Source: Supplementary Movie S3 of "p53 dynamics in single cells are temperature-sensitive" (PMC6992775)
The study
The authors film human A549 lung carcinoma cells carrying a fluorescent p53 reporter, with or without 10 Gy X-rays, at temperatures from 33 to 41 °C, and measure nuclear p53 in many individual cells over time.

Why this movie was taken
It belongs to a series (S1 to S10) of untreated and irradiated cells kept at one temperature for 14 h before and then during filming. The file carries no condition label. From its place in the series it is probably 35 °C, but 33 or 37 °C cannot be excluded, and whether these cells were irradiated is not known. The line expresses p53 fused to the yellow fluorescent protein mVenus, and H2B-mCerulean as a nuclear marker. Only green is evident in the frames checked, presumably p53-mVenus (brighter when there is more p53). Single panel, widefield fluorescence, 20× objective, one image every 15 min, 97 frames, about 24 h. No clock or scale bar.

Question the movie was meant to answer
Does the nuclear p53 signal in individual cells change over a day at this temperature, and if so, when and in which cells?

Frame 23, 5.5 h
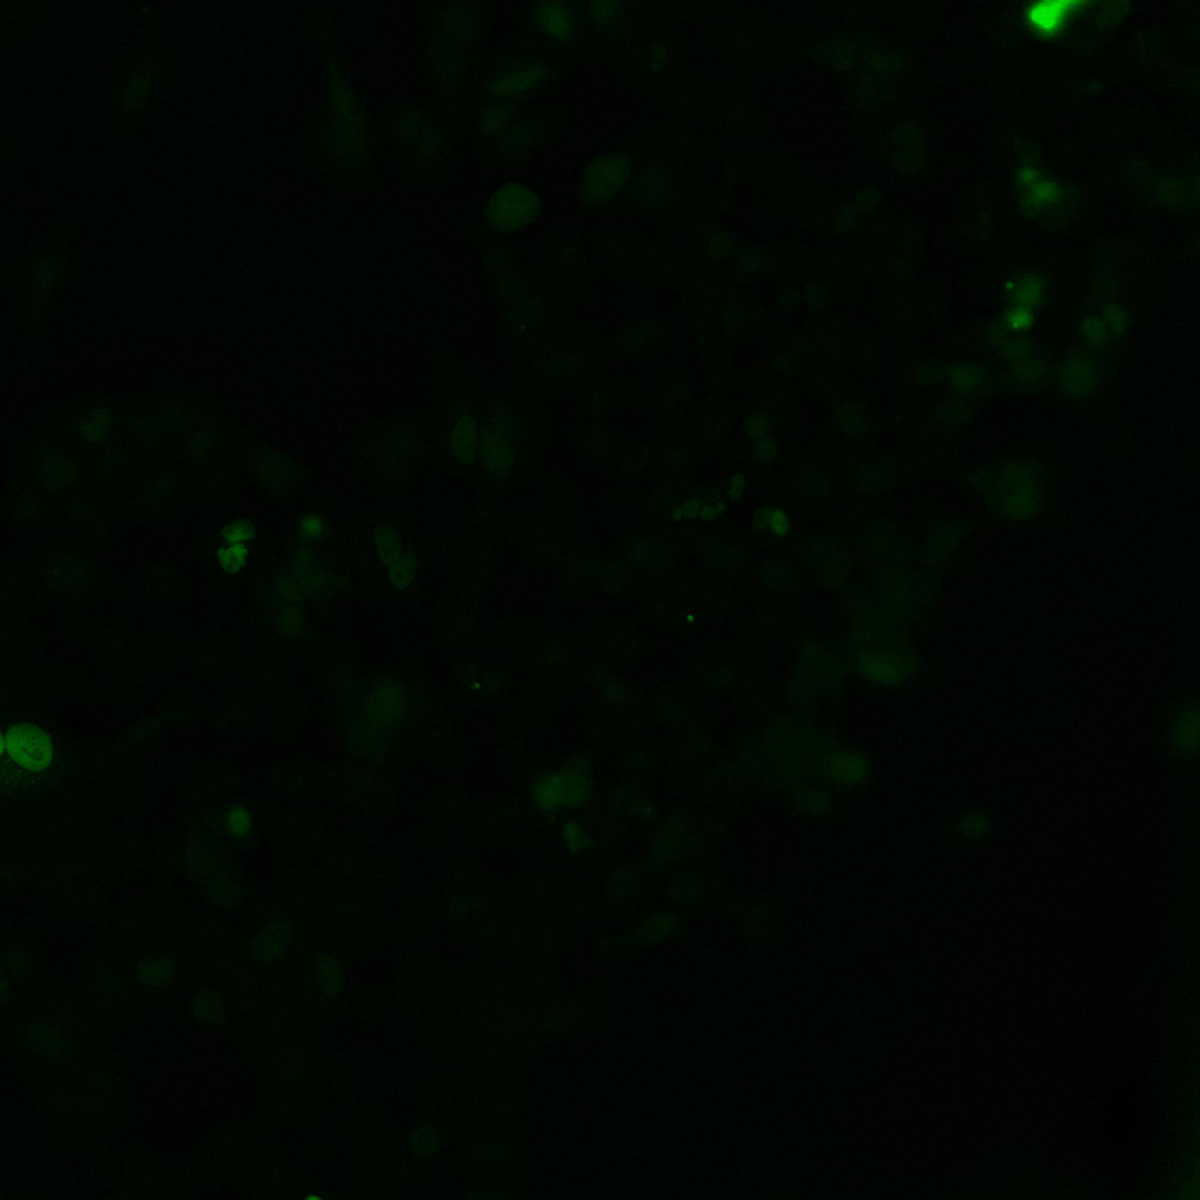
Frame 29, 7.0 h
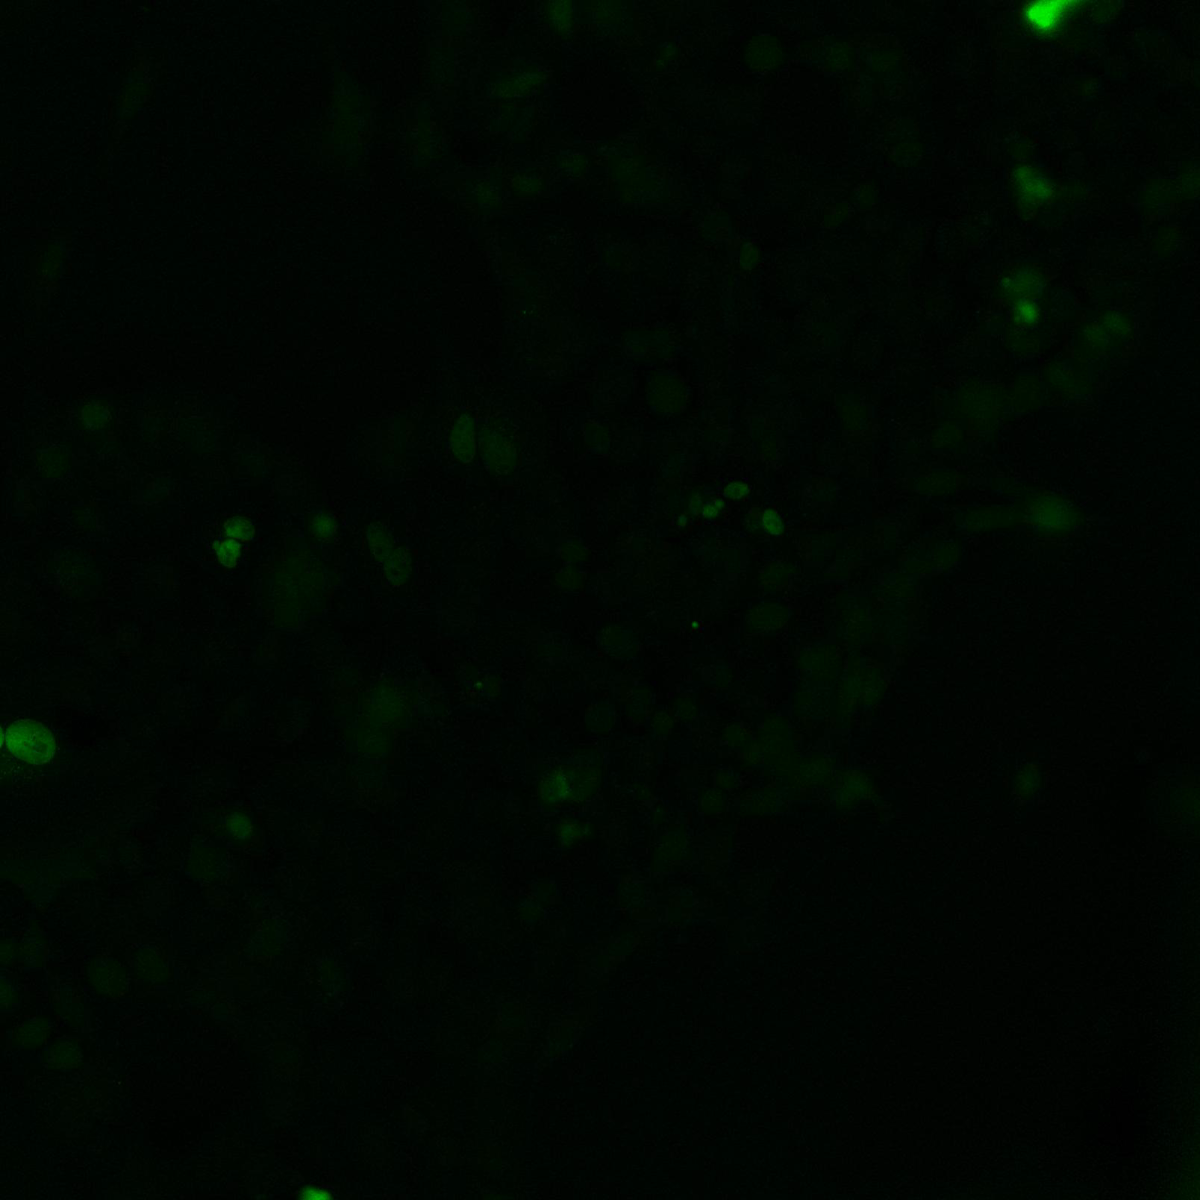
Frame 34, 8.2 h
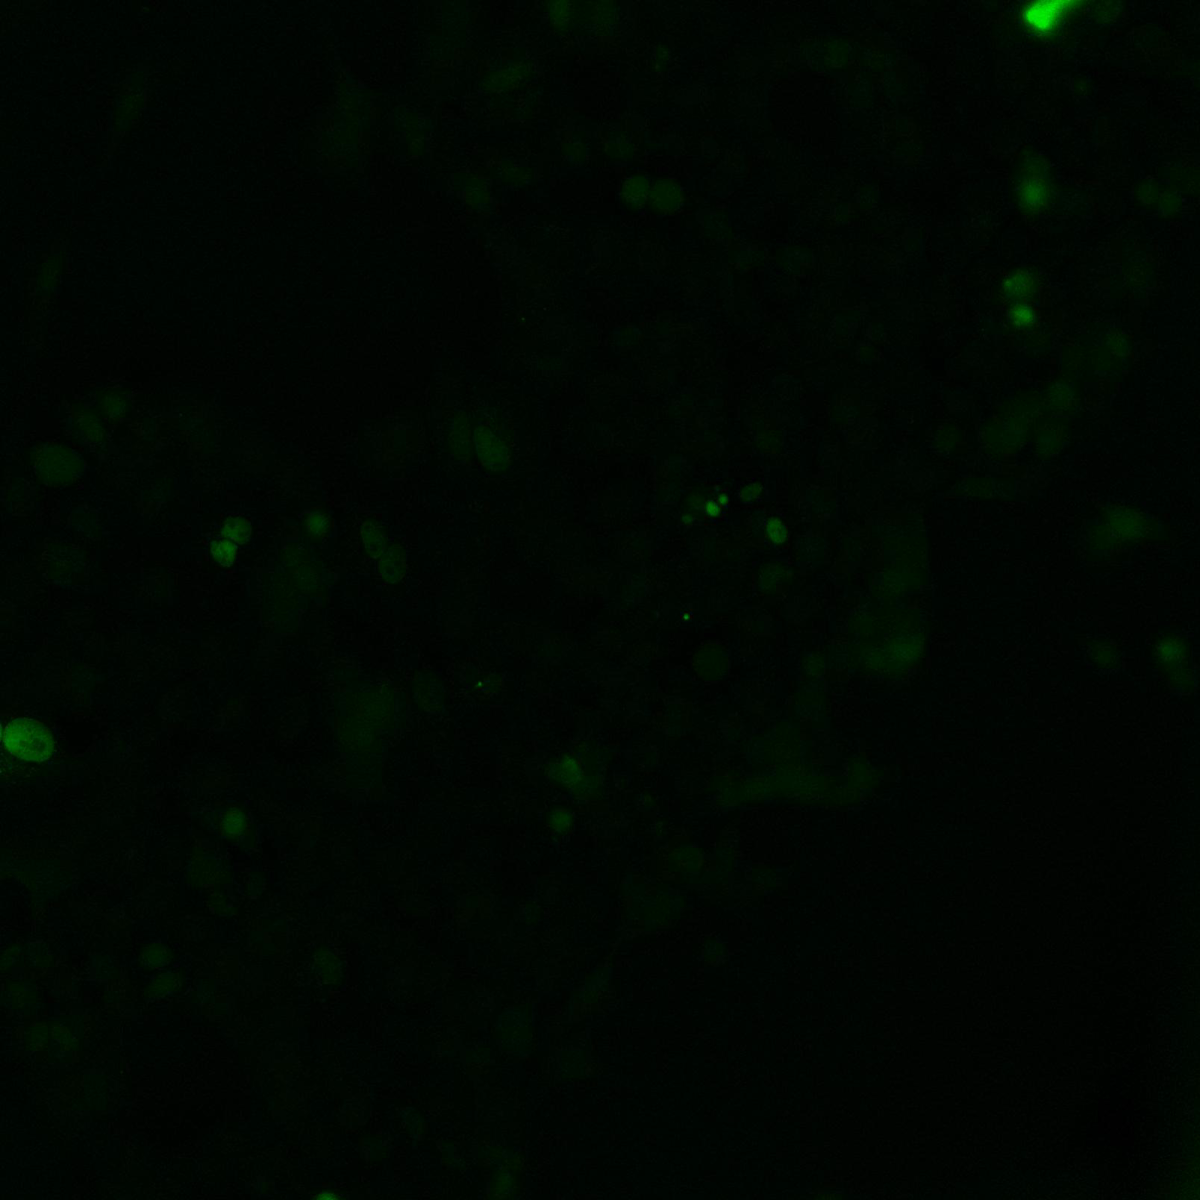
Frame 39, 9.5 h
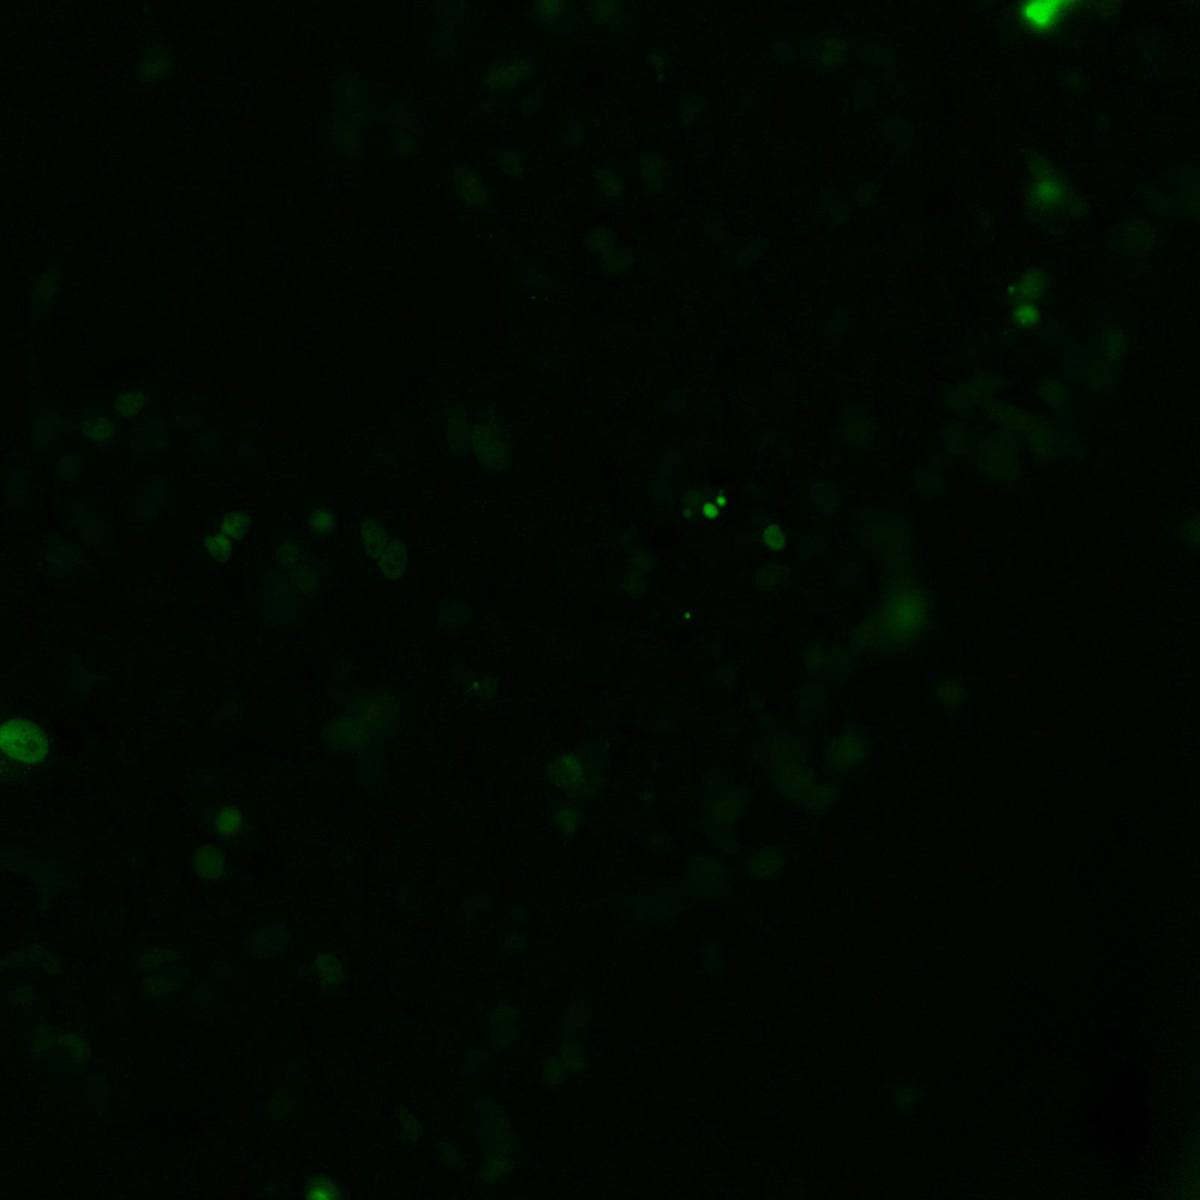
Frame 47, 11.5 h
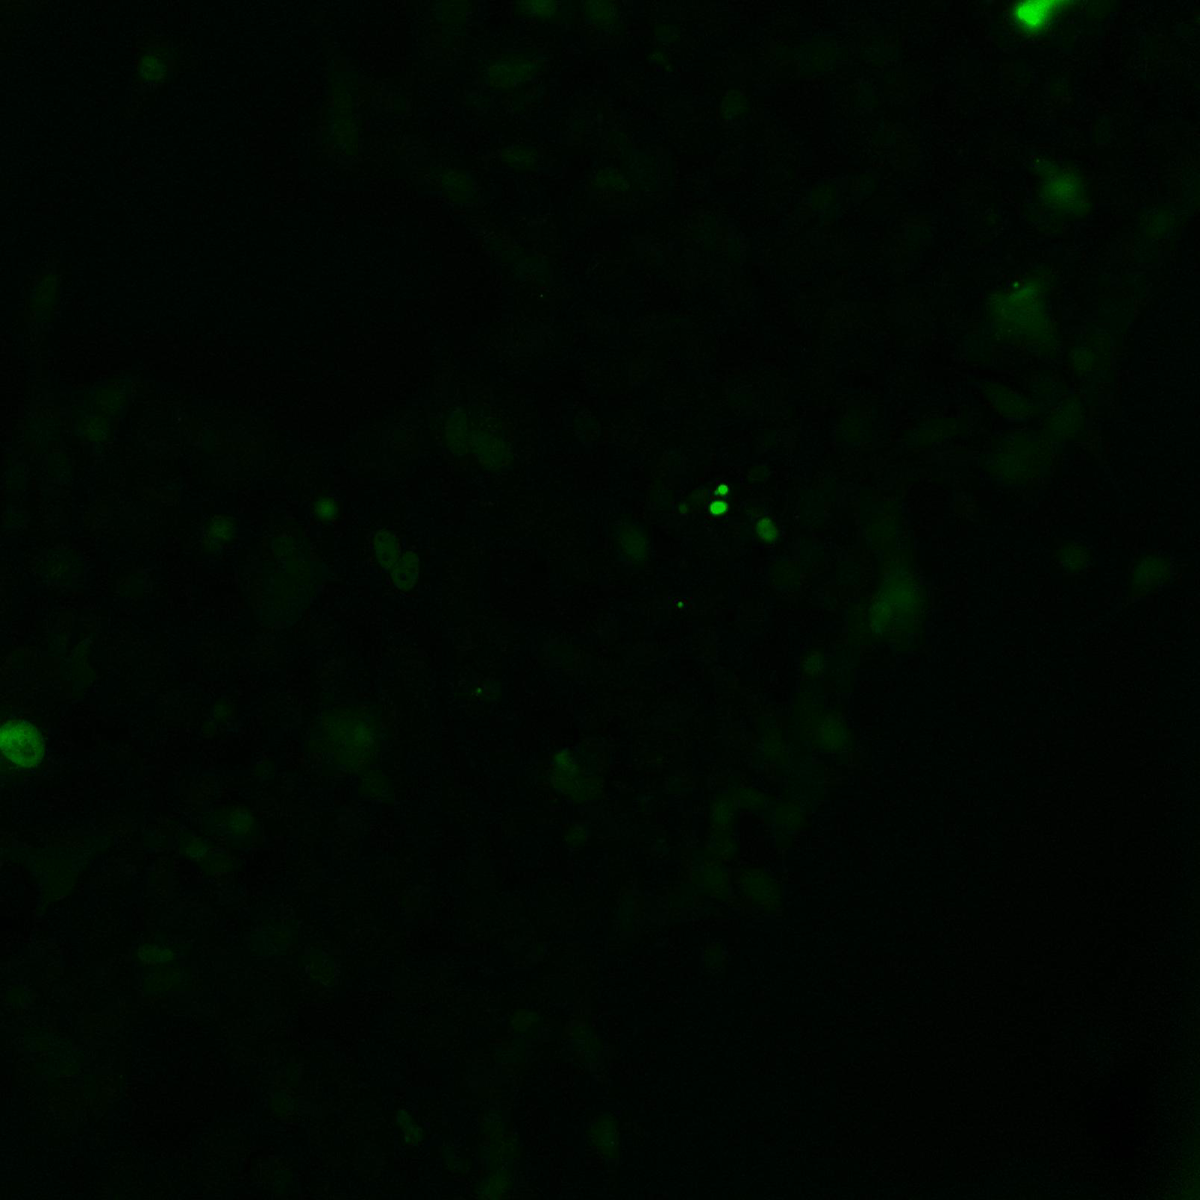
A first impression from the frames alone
The oval nucleus called a single pulse may pulse three times, about 6.5-7 h apart. Frames: the notes treat this nucleus as one rise and fall (11-16 h) plus a later unrelated brightening. Across the contact sheets, a small oval nucleus is outlined at nearly the same place in three episodes: about 6.0-8.2 h (faint by 8.8 h), about 12.2-15.0 h (faint by 15.5 h), and about 19.8-21.2 h (fading by 21.8 h). It is nearly invisible in between, and its last appearance is a ring with a darker centre. Established: delayed p53-MDM2 feedback gives repeated pulses several hours apart. Inference: this may be a second recurrent pulser beside the compact lower-left nucleus. Its highs (roughly 7, 14 and 20.5 h) do not match that nucleus's highs (4.5, 9.8, 15.8 and 21.8 h), so one shared focus cycle is unlikely and the cells may run on independent clocks. The first episode could instead be one bead of the fragmented nucleus, so identity must be established.

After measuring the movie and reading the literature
One probably undamaged nucleus pulses p53 three times
One cell in this probably unirradiated dish raises and lowers its p53 protein three times in a day, about 6 to 7 hours apart and out of step with its neighbours, as undamaged cells are already known to do.

The first reader suspected that a small oval nucleus, noted as one pulse, pulses three times. In this one nucleus, it does. I followed it through all 97 frames; it stays visible in every trough and is distinct from the fragmented nucleus from frame 1. Its background-corrected p53 signal peaks at 7.75, 14.25 and 20.25 h (37, 48 and 20 grey levels), with troughs of 5 to 7, against noise of about 1. Integrated flux, which tolerates blur, peaks at 7.25, 14.0 and 20.25 h. Intervals are 6.25 to 7 h.

Focus could not be tested with H2B, which is absent. A nearby particle is sharpest from 8 to 14 h, through the first trough; its correlation with the nucleus is 0.15, and an adjacent nucleus rises and falls only once. Against my reading, the second trough coincides with blur, pulse 3 with refocusing near 19.75 h, and whole-field sharpness correlates 0.38 with the trace. Pulse 3 is the weakest, although its flux starts rising two hours earlier.

The compact lower-left nucleus also pulses, at 4.75, 9.5, 15.5 and 22.0 h, uncorrelated with the first. So 2 of 4 hand-followed nuclei or pairs pulse repeatedly, out of phase. Clocks are not shown: matched smooth noise gives equal regularity in about 2% of runs, for a nucleus selected for looking regular, and the compact nucleus has uneven intervals.

S2, S4 and S6 show a common early pulse; S3 does not, and cells divide in it, which irradiated cells almost never do (Fig 2G). I infer an untreated dish, probably 35 C. S1 holds a clear repeated pulser; S5 only weak cases.

The paper plots the untreated 35 C population as flat (Fig 2B, Supp Figs 1 and 2F) and shows single-cell pulses for irradiated cells, or for untreated cells after a heat shift (Fig 5). Asynchronous single-cell pulses are compatible with a flat median.

The phenomenon is known. Spontaneous, asynchronous pulses in undamaged cells are described in PMC3218058 and PMC3906995, and 68% of untreated RPE cells pulse in PMC10673849. A slower spontaneous rhythm is suggested by 4 of 5 intervals of at least 6 h, against 5 of 49 in S4, but the S1/S2 and S5/S6 pairs show no difference. Mechanism is untested. Real observation, ordinary explanation, low novelty.

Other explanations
1. Focus or height change. Against: flux changes 2-5 fold, the particle is sharp through trough 1, and the neighbour does not follow. For: the nucleus and particle are blurred around 16-19 h, the particle refocuses near pulse 3, field sharpness correlates 0.38, no H2B. About 8% as the cause of all three; a contribution to pulse 3 is likely enough that pulse 3 is the weakest claim.
2. Different nuclei, or a fragment of the dying nucleus. Against: continuous track visible in every trough. About 3%.
3. Shape change: the nucleus narrows and rotates at 13.5-14.75 h. Against: integrated flux also rises. May exaggerate pulse 2. About 5%.
4. Stress from the fragmented neighbour. It brightens steadily, so does not set the timing; could raise the chance of pulsing. Not testable.
5. The cell was irradiated. Against: divisions, no common first pulse. About 5-10%.
6. Random smooth fluctuation rather than an oscillator. Individual pulses exceed noise 8-30 fold, but regularity is only weakly supported. Open.

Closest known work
Nearest opened: PMC3218058 (passages), a model paper summarising Loewer et al. 2010: spontaneous, asynchronous, irregular p53 pulses in unstressed cells; in the model 38% of cells have more than two pulses per cycle. Same kind; differs in being a model, without temperature.
PMC3906995 (passages): states that p53 is frequently activated as spontaneous pulses in proliferating cells. Other cell line, damage dosing.
PMC10673849 (passages): 68% of untreated RPE cells pulse. Other cell line, no temperature series.
PMC3003696 (Loewer 2010, primary report): tried, not in the open collection.
PMC6992775 (source): temperature effect in irradiated A549 cells.
PMC11965341: abstract opening only; oscillations after DNA breaks.
Left as new: only an example in A549 at probably 35 C.

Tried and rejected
First tracking pass had seeds about 13 px too low; redone. Edge sharpness of the target is too noisy to use. Twin tracks merged after about 16 h and the neighbour track jumped to the bright blob after 21.75 h; those parts were ignored. Automatic tracking failed its positive control in S3, so no frequency is claimed. Fragment identity rejected. Independent clocks not established. Slower-than-irradiated reading not supported by the S1/S2 and S5/S6 pairs.

